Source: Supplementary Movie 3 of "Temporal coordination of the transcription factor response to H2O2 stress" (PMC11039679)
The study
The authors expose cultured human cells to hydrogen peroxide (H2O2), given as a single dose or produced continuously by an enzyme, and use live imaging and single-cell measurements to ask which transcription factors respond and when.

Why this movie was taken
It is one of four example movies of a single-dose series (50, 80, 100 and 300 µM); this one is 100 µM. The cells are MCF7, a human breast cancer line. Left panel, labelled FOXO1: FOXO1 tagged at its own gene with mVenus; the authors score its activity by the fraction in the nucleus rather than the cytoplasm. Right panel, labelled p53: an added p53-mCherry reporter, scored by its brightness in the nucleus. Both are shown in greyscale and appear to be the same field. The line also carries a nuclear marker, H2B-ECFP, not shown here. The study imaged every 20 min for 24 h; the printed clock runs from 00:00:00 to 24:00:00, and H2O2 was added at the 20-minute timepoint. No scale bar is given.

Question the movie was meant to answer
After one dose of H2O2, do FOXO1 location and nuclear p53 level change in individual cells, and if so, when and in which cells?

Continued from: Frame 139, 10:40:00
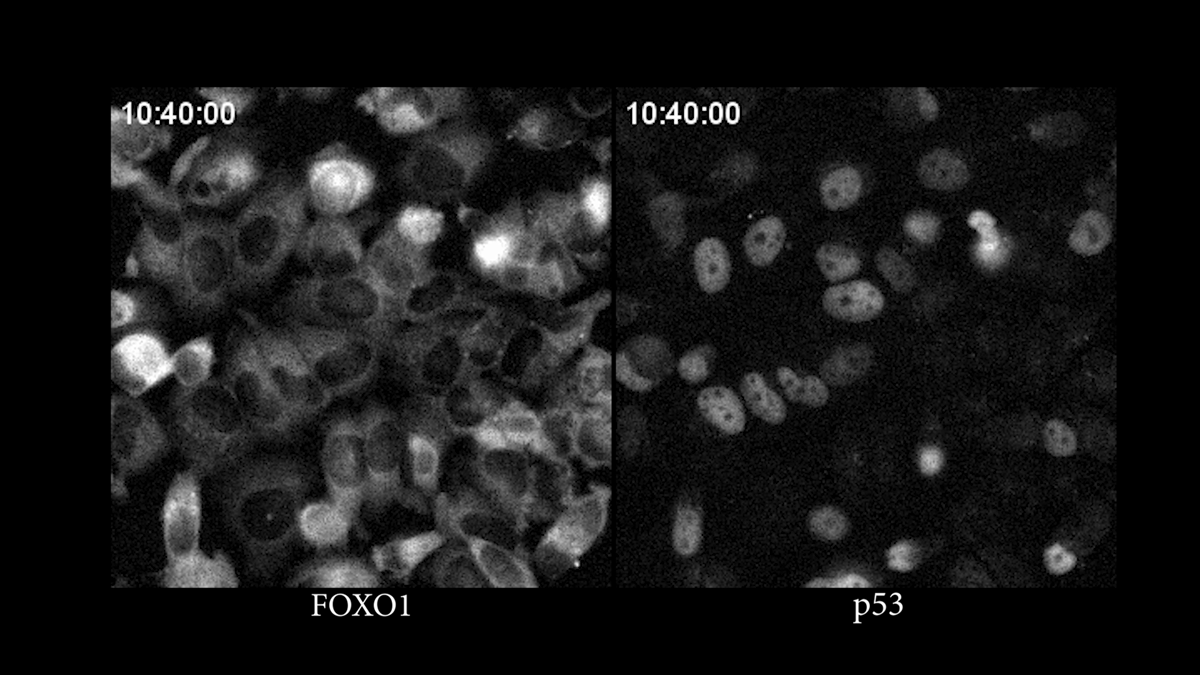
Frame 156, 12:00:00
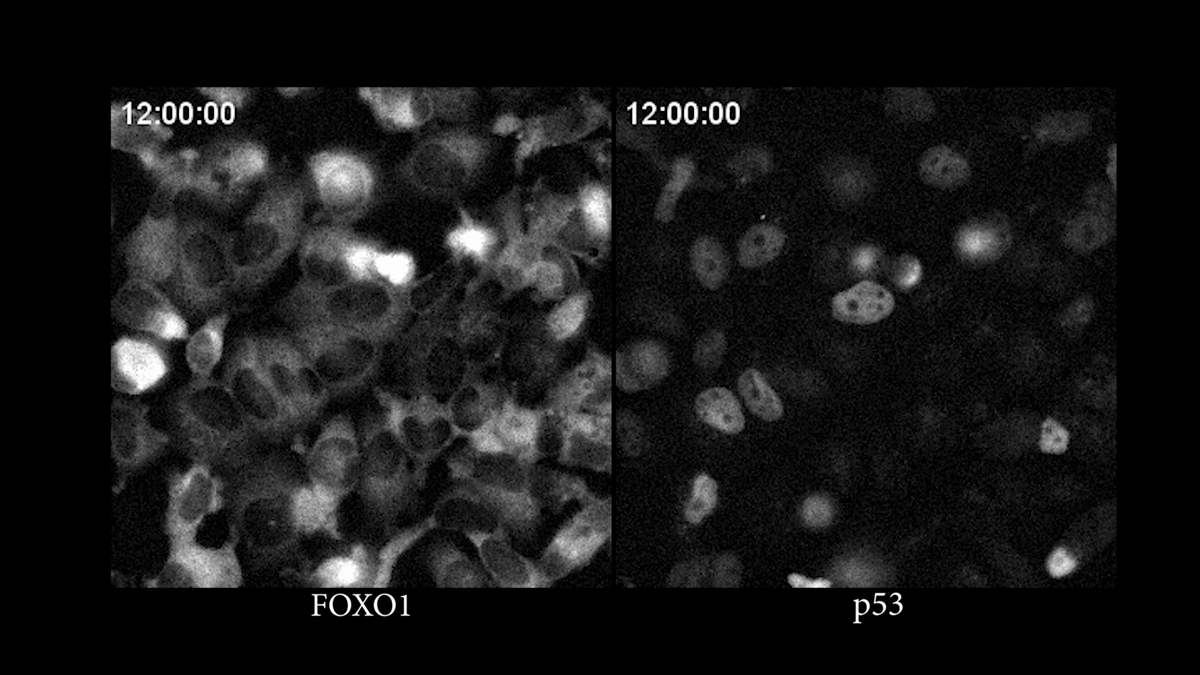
Many surviving cells are now losing p53, including former FOXO1 holdouts. The bilobed nucleus beside the central-left pair fades from bright at 10:40 to nearly dark by 12:00, and several upper nuclei also dim. That pair and one large central nucleus stay bright, so decline is not synchronised even among neighbours. Feedback through p53-induced MDM2 probably restores degradation as damage signalling eases; unrepaired damage could sustain the rest. Some dimming may be focal drift.

Two adjoining cells in the upper centre probably began dying. Their FOXO1 signal condenses into very bright round bodies from 11:00 to 11:40, and one p53-bearing nucleus goes from speckled to a compact crescent, favouring apoptosis over mitosis.

A shrunken lower-central cell survives its contraction: by 11:00 to 11:20 it has probably respread, with a large, dimmer p53 nucleus that is almost dark by 11:40. Compaction would explain its extreme brightness at 10:40, but a flat p53-bright nucleus lay there shortly before, so p53 itself also seems to fall. Other contracted cells along the lower edge stay compact.

FOXO1 stays mostly cytoplasmic in flat cells, so p53 falls without clear FOXO1 re-entry.

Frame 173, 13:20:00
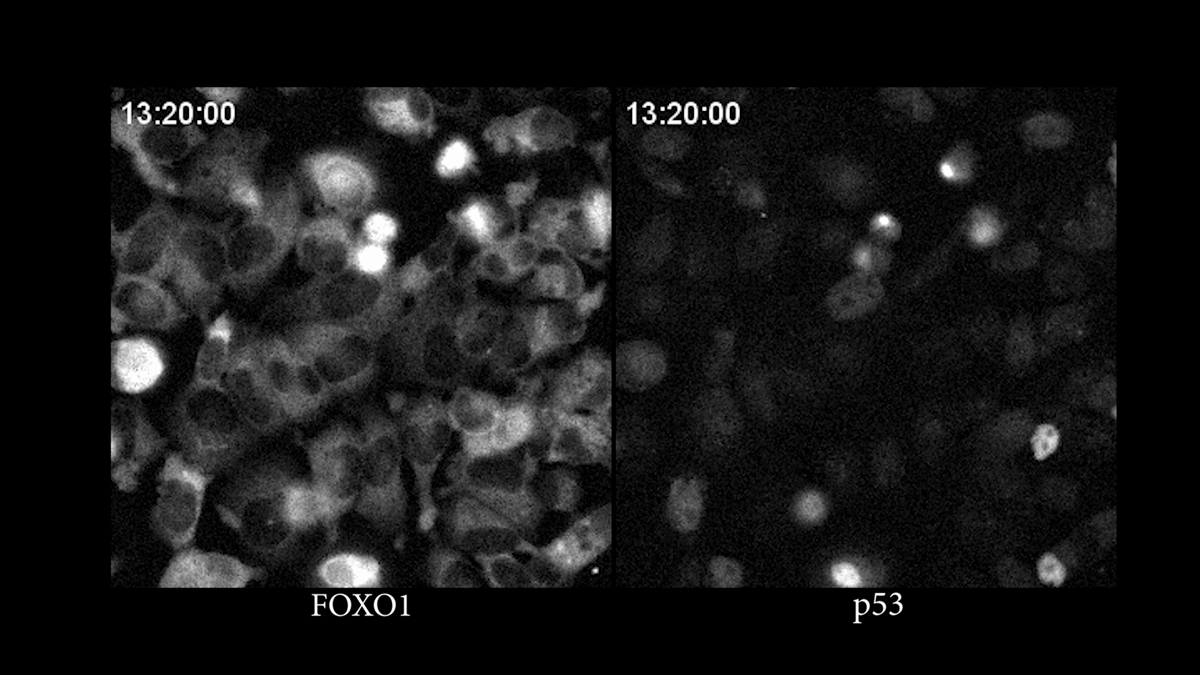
Degradation of p53 has now caught up with the flat cells that were still holding it, while some that pulsed first begin to rebuild it. The central-left pair dims from 12:20 and is almost dark by 13:20, the upper-left nuclei fade alongside it, and the large central nucleus, still bright at 12:20, falls steadily without disappearing. FOXO1 stays cytoplasmic in these cells, so focus loss is an unlikely explanation. Restored MDM2 activity, probably p53-induced, fits this loss over roughly an hour. My suggestion that unrepaired damage sustained these cells now looks weaker: most were simply later.

In the right-hand cells, one nucleus that peaked near 06:20 and was near background by 08:20 climbs again from about 12:20, and neighbours follow faintly by 13:20. Persisting damage could restart a pulse there, without clear FOXO1 re-entry.

Another p53-bearing cell, at the upper right, instead probably dies. At 12:20 its nucleus fills with FOXO1 while p53 remains visible; by 12:40 it has collapsed into a compact, bright body, and p53 then concentrates at one side. Apoptosis is likely, but FOXO1 import or early cell thickening could explain the filling. The lower-left cell compacts and then respreads with dimmer p53, so shrinkage alone does not mean death.

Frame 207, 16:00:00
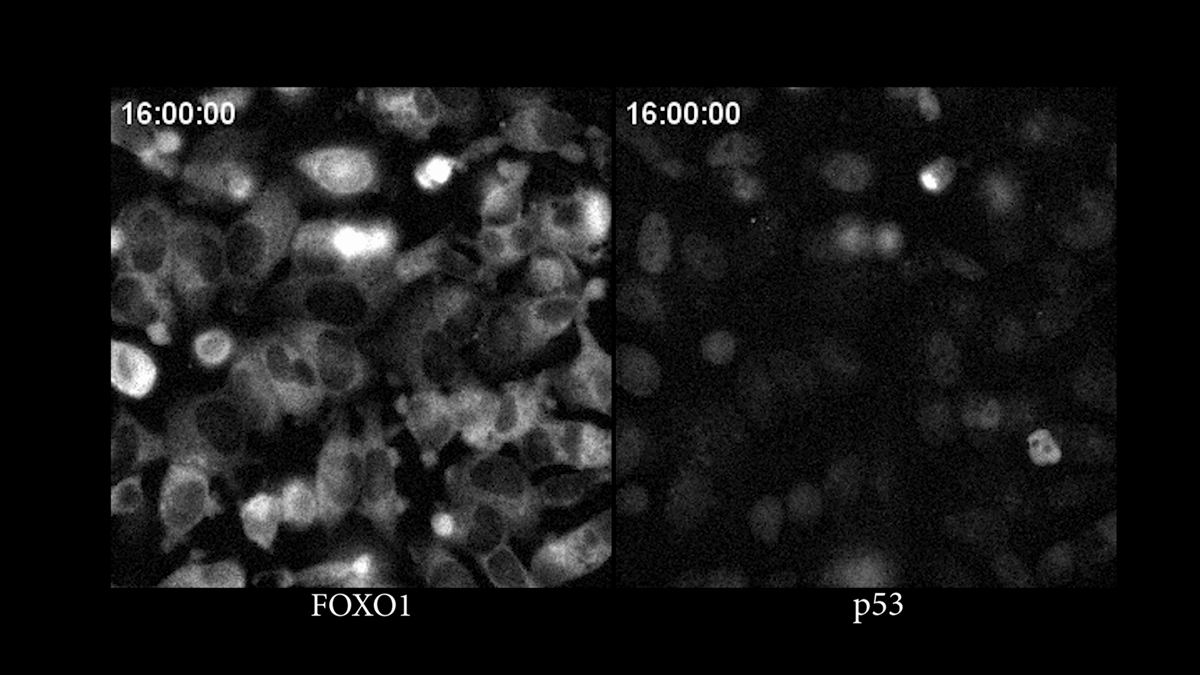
Cells that pulsed first are now running a second p53 pulse while the late ones finish their first. Several right-hand and lower-right nuclei, peaking near 06:00 to 07:00 before, peak again at about 14:00 to 14:40; some are back near background by 15:20 to 16:00. One nearly regains its first height, while others reach about half. The 7 to 8 hour spacing exceeds the roughly 5.5 hour period reported in gamma-irradiated MCF7 cells (PMC2553322), perhaps because oxidative damage or recovery differs. Persisting damage, with falling MDM2, could restart the pulse.

The large central nucleus fades to near background by 14:00, and bright nuclei along the lower edge dim more gradually, probably as MDM2 turnover outpaces stabilisation. One compact right-hand nucleus with dark gaps stays bright throughout, so damage signalling or weak feedback may sustain p53 there. An upper-left nucleus begins to rise from about 14:40, later than the right-hand group. A left-hand cell rounds up by 14:00 and remains rounded, so its visible p53 may reflect compaction.

FOXO1 stays mostly cytoplasmic, so renewed p53 needs no visible FOXO1 wave. The upper-centre and upper-right bodies never respread, strengthening the case for death, whereas a bright p53-bearing neighbour at the upper right loses its compact FOXO1 signal by 14:40 and probably flattened.

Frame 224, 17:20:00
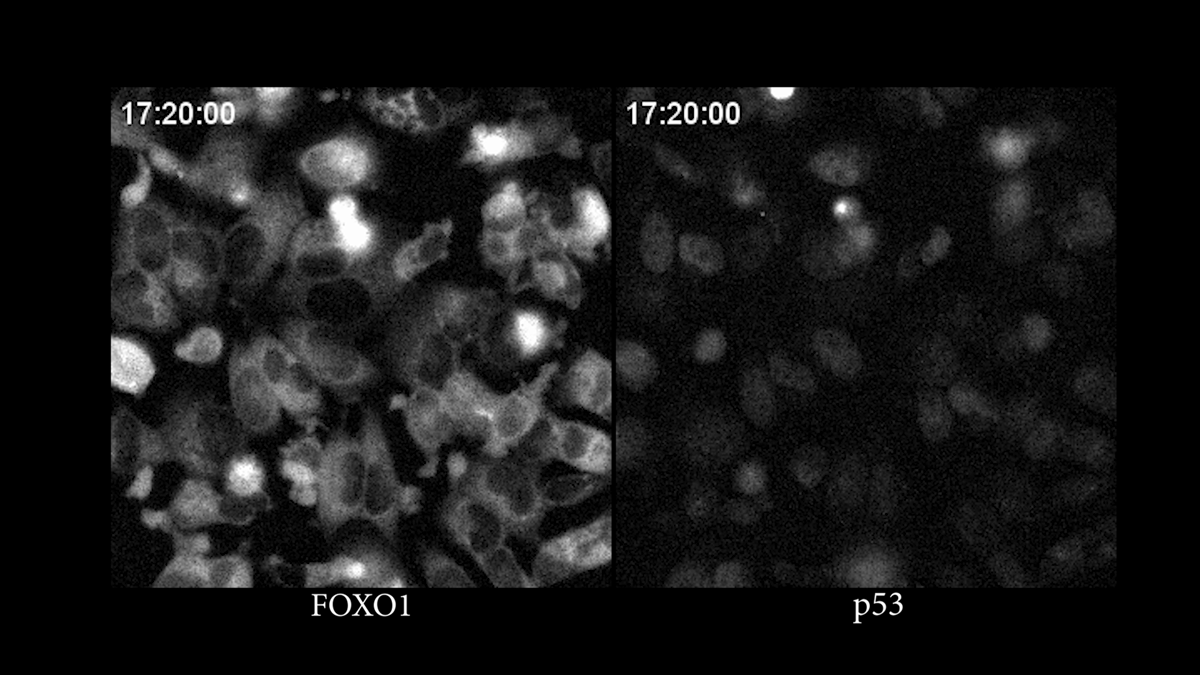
Several flat cells are rebuilding p53 after their first decline, which strengthens the case for a second pulse. An upper-left nucleus that was faint at 16:00 climbs steadily, and central-left nuclei that were near background become clear by 17:20, though still modest. FOXO1 remains cytoplasmic in these cells, so p53 again rises without it. If damage persists, falling MDM2 after the first pulse could let the kinases stabilise p53 once more; focus may still contribute to the contrast.

The bright right-hand exception loses most of its p53 between 16:00 and 17:00, so its signalling was delayed rather than indefinitely sustained, although release from compaction could add to the dimming.

Just above it, a flat cell with a FOXO1-dark nucleus retracts by 16:20 and is a bright ball by 16:40. Its p53 signal is compact but modest. Mitotic rounding, apoptosis and reversible contraction all remain possible. One p53-bearing upper-centre body condenses further to a bright point, consistent with late apoptosis.

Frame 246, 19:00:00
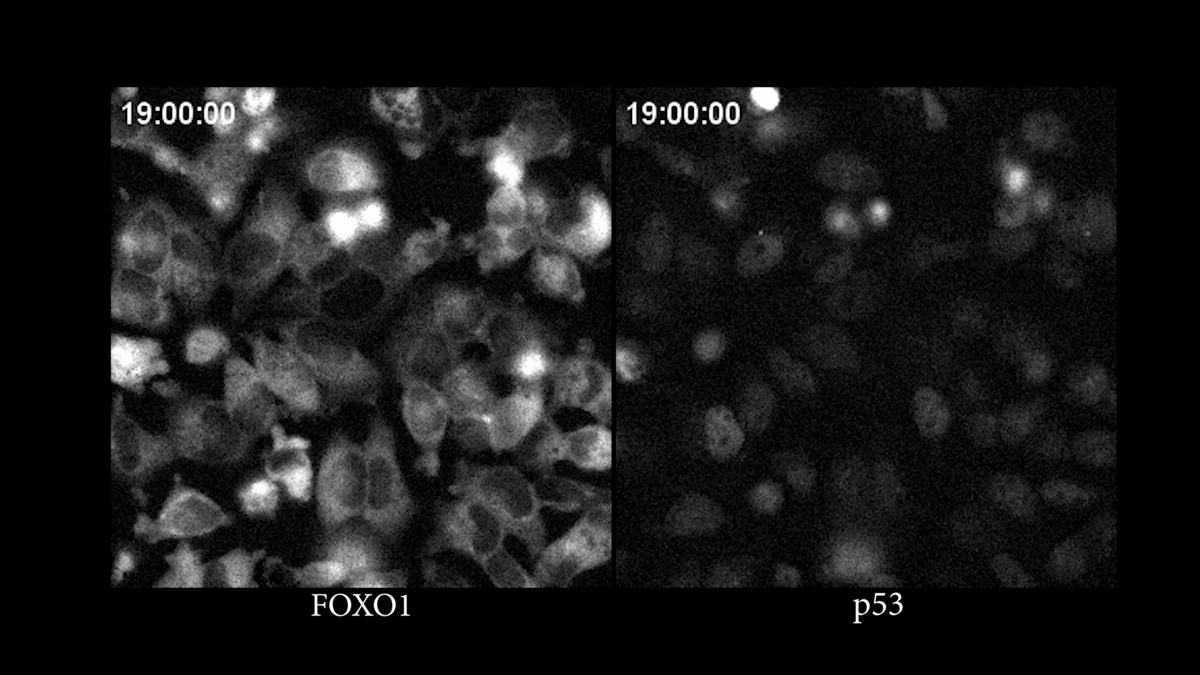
Surviving cells are now passing p53 activity along out of step: some are starting or extending a rise while others already fall. In the upper left, a FOXO1-excluding cell whose nucleus was barely visible at 17:20 gains p53 from about 18:20, as two neighbours that led the renewed rise dim. A lower-left nucleus also emerges from haze, and one right of centre becomes clearer. Cell-specific phases of MDM2 feedback probably produce this mix.

The central-left group holds p53 until about 18:20, then weakens. Its FOXO1-dark nuclei blur too, so focus or overlap may contribute; I would not call FOXO1 re-entry. Elsewhere FOXO1 mostly stays cytoplasmic.

The rounded left-edge cell probably undergoes apoptosis: its p53 signal turns from diffuse to patchy by 18:20, and its surface becomes irregular. The right-hand cell that rounded at 16:40 remains a ball, shrinking without visible daughters, which makes ordinary mitosis less likely.

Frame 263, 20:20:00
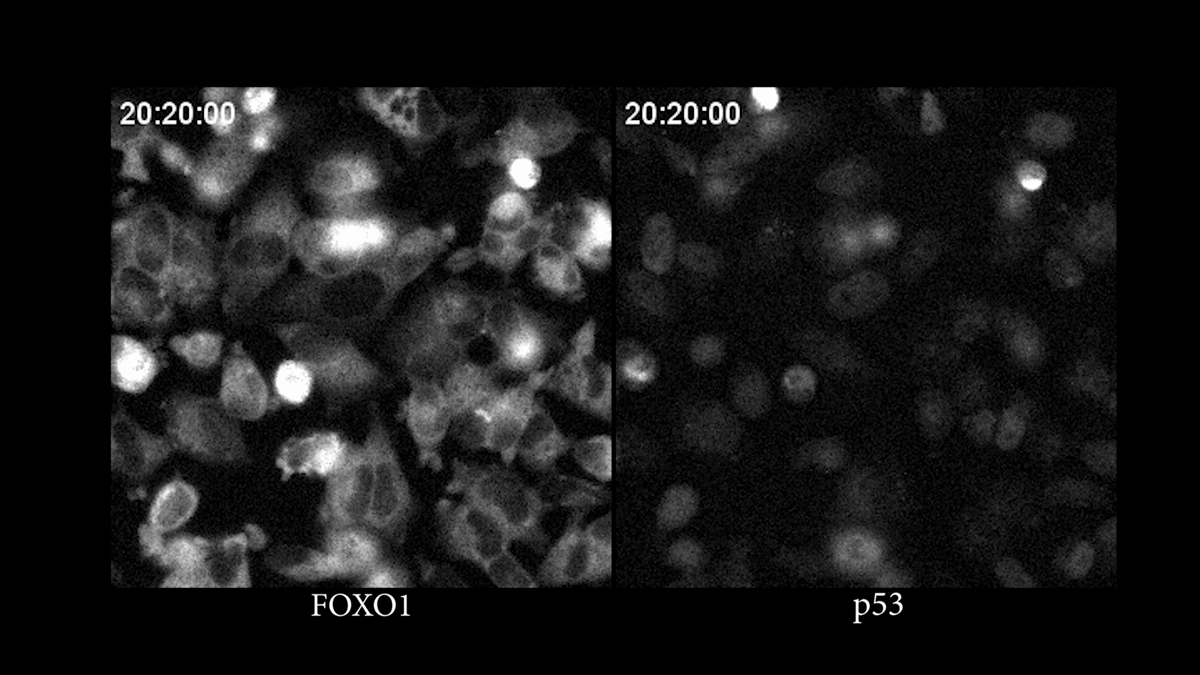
P53 activity keeps passing between cells out of phase. The upper-left cell that gained p53 from 18:20 holds it at 19:20, then loses nearly all of it by 20:20. Its FOXO1-dark nucleus stays recognisable, so focus is an unlikely sole cause and restored MDM2 turnover fits. A lower-left nucleus and one right of centre also fade. Meanwhile the large, strongly FOXO1-excluding central nucleus regains p53 gradually from about 19:00, roughly doubling by 20:20. FOXO1 stays mostly cytoplasmic in flat cells, so neither direction needs its re-entry.

A central-left p53-bearing cell rounds into a bright ball by 19:20. An hour later it has shrunk slightly and shows no daughters, so apoptosis is possible, but mitotic delay remains an alternative. In the left-edge and upper-right bodies, surfaces become smoother and p53 sits in a sharp one-sided cap, consistent with late apoptotic condensation. The right-hand ball from 16:40 now looks broader, beside an oval p53 nucleus; respreading or an underlying neighbour could explain this, so its death is less certain.

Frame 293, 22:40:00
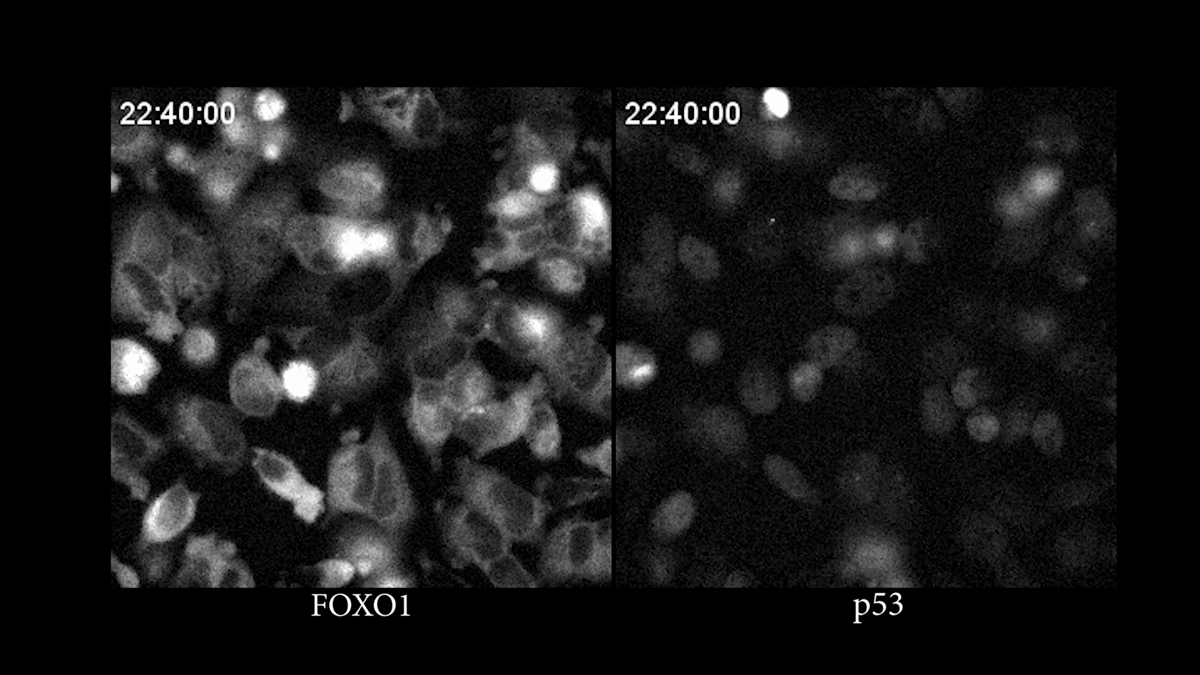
Surviving cells are still running p53 out of step, now through smaller rises and falls. The large central nucleus holds its recent p53 until about 21:40, then fades, and the left-hand member of an upper-left pair fades too while its neighbour stays clear. A central-left nucleus and several in the right-hand cluster become clearer by 22:20 to 22:40. Kinase signalling and MDM2 feedback probably remain active at different phases, although sharper focus could add to these modest gains. FOXO1 stays cytoplasmic in most flat cells, with no clear second wave.

A lower-central cell blebs, rounds and stretches repeatedly. By 22:20 it is elongated, with a FOXO1-dark nucleus at one end and visible p53, so its contractions reflect active cortical remodelling rather than completed death.

The central-left ball has produced no visible daughters in over three hours, and its p53 signal is more compact; apoptosis now looks likelier than mitotic delay. The left-edge body's p53 narrows to a bright streak, again consistent with late nuclear condensation.

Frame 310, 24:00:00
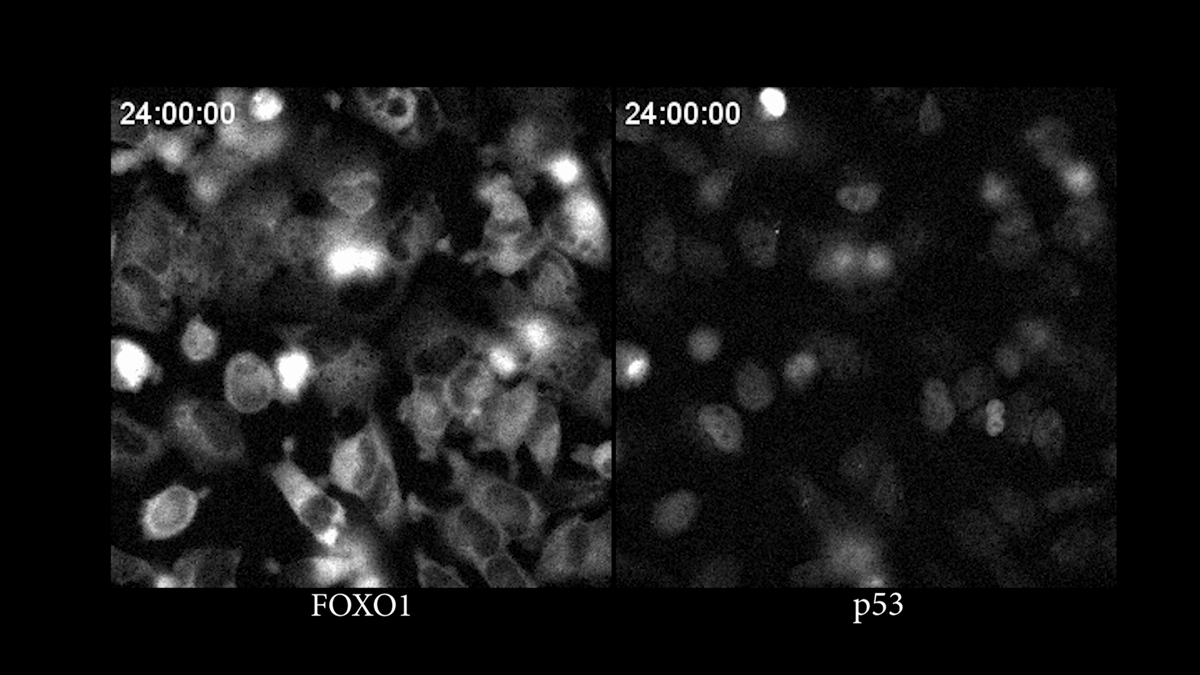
At 24 hours, surviving cells are still switching p53 on and off out of phase. The large central nucleus fades by 23:20 while its FOXO1-excluding outline stays sharp, so this is probably real turnover through MDM2. In the upper left, one clear nucleus dims while a neighbour rises. A lower-left nucleus also gains p53 by 23:20, with dark, probably nucleolar, gaps. The contractile lower-central cell loses most visible p53 as it shortens and stretches again, its FOXO1-dark nucleus now at the opposite end.

New rounding continues: a cell right of centre gathers itself by 23:20 and is a bright ball by 23:40. Apoptosis, mitosis and reversible contraction all remain possible. In the right-hand cluster, a round p53 nucleus narrows and becomes bilobed; squeezing or early fragmentation could explain that.

FOXO1 stays mostly cytoplasmic. The cells therefore made one early, largely shared FOXO1 response, followed by delayed, increasingly unsynchronised p53 activity.

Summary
MCF7 cells met one peroxide dose with two successive programmes. Before it, FOXO1 was mostly cytoplasmic, probably through AKT and 14-3-3, and p53 was low, probably through MDM2-driven degradation. FOXO1 responded by relocating: it briefly lost its exclusion at 00:40 and partly regained it by 01:00, then filled nearly every flat nucleus by 01:20 to 01:40. Cells exported it at different times, from about 02:00 to 06:00, probably as peroxide was cleared and AKT control returned. p53 responded by accumulating, visibly from about 03:40 to 04:40 in cells that had released FOXO1. Many early-releasing right-hand and lower-right cells completed a pulse, peaking at about 06:00 to 07:20 and fading by 08:20 to 08:40, just as late exporters became p53-bright. Those later cells mostly lost p53 between 10:40 and 14:00, while several early responders pulsed again at about 14:00 to 14:40. MDM2 feedback probably ended each pulse. Smaller, out-of-phase rises and falls followed until 24:00, without a clear second FOXO1 wave. From about 09:00 some cells rounded or condensed; several probably died, whereas others respread.

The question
Yes: both factors change in individual cells, mostly in sequence. The 00:00 and 01:40 frames show FOXO1 entering nearly all flat nuclei while p53 stays low. Frames from 03:00 to 06:00 show staggered FOXO1 exit, and those from 04:40 to 10:40 show p53 rising, and in early responders falling, where FOXO1 is cytoplasmic. The movie therefore answers timing and order clearly for flat cells, but "which cells" only partly: piled or rounded cells cannot be scored, H2B is absent, and only some nuclei could be followed throughout. The companion movies suggest dose matters: at 50 µM FOXO1 stays mainly cytoplasmic after 01:00, and at 300 µM most nuclei still hold it at 05:00. Single fields without an untreated control cannot exclude spontaneous p53 pulses.

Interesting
Late FOXO1 exporters accumulated p53 later, when many early exporters had already finished a pulse. The oxidised state that holds FOXO1 nuclear might delay p53. I am moderately confident of the order, not the cause; a few early exporters also held p53 for long. Track both factors with a peroxiredoxin redox reporter, and vary peroxiredoxin or thioredoxin activity.

Early responders repeated p53 pulses 7 to 8 hours apart, nearly in step, longer than the roughly 5.5 hours reported in irradiated MCF7 cells (PMC2553322). Slow repair of oxidative damage might stretch the interval. Confidence in the repeat is good for the nuclei followed, low for the cause. Test with a DNA-break reporter and ATM inhibition between pulses.

Most central holdouts exported FOXO1 almost together between 04:40 and 05:00. They may share peroxide clearance, or simply ancestry or cell-cycle stage. Confidence in the synchrony is moderate, in coupling low. Test with lineage tracking, sparse plating, and mixing with catalase-overexpressing cells.

Some p53-bearing cells condensed into bodies with one-sided p53 caps, while others contracted and respread. MCF7 cells lack functional caspase-3 (PMC4096536), so these deaths may be slow or atypical. Death is likely for several; a causal role for p53 is uncertain. Use annexin V, a membrane-integrity dye and the H2B channel, with p53 knockout and caspase inhibition.

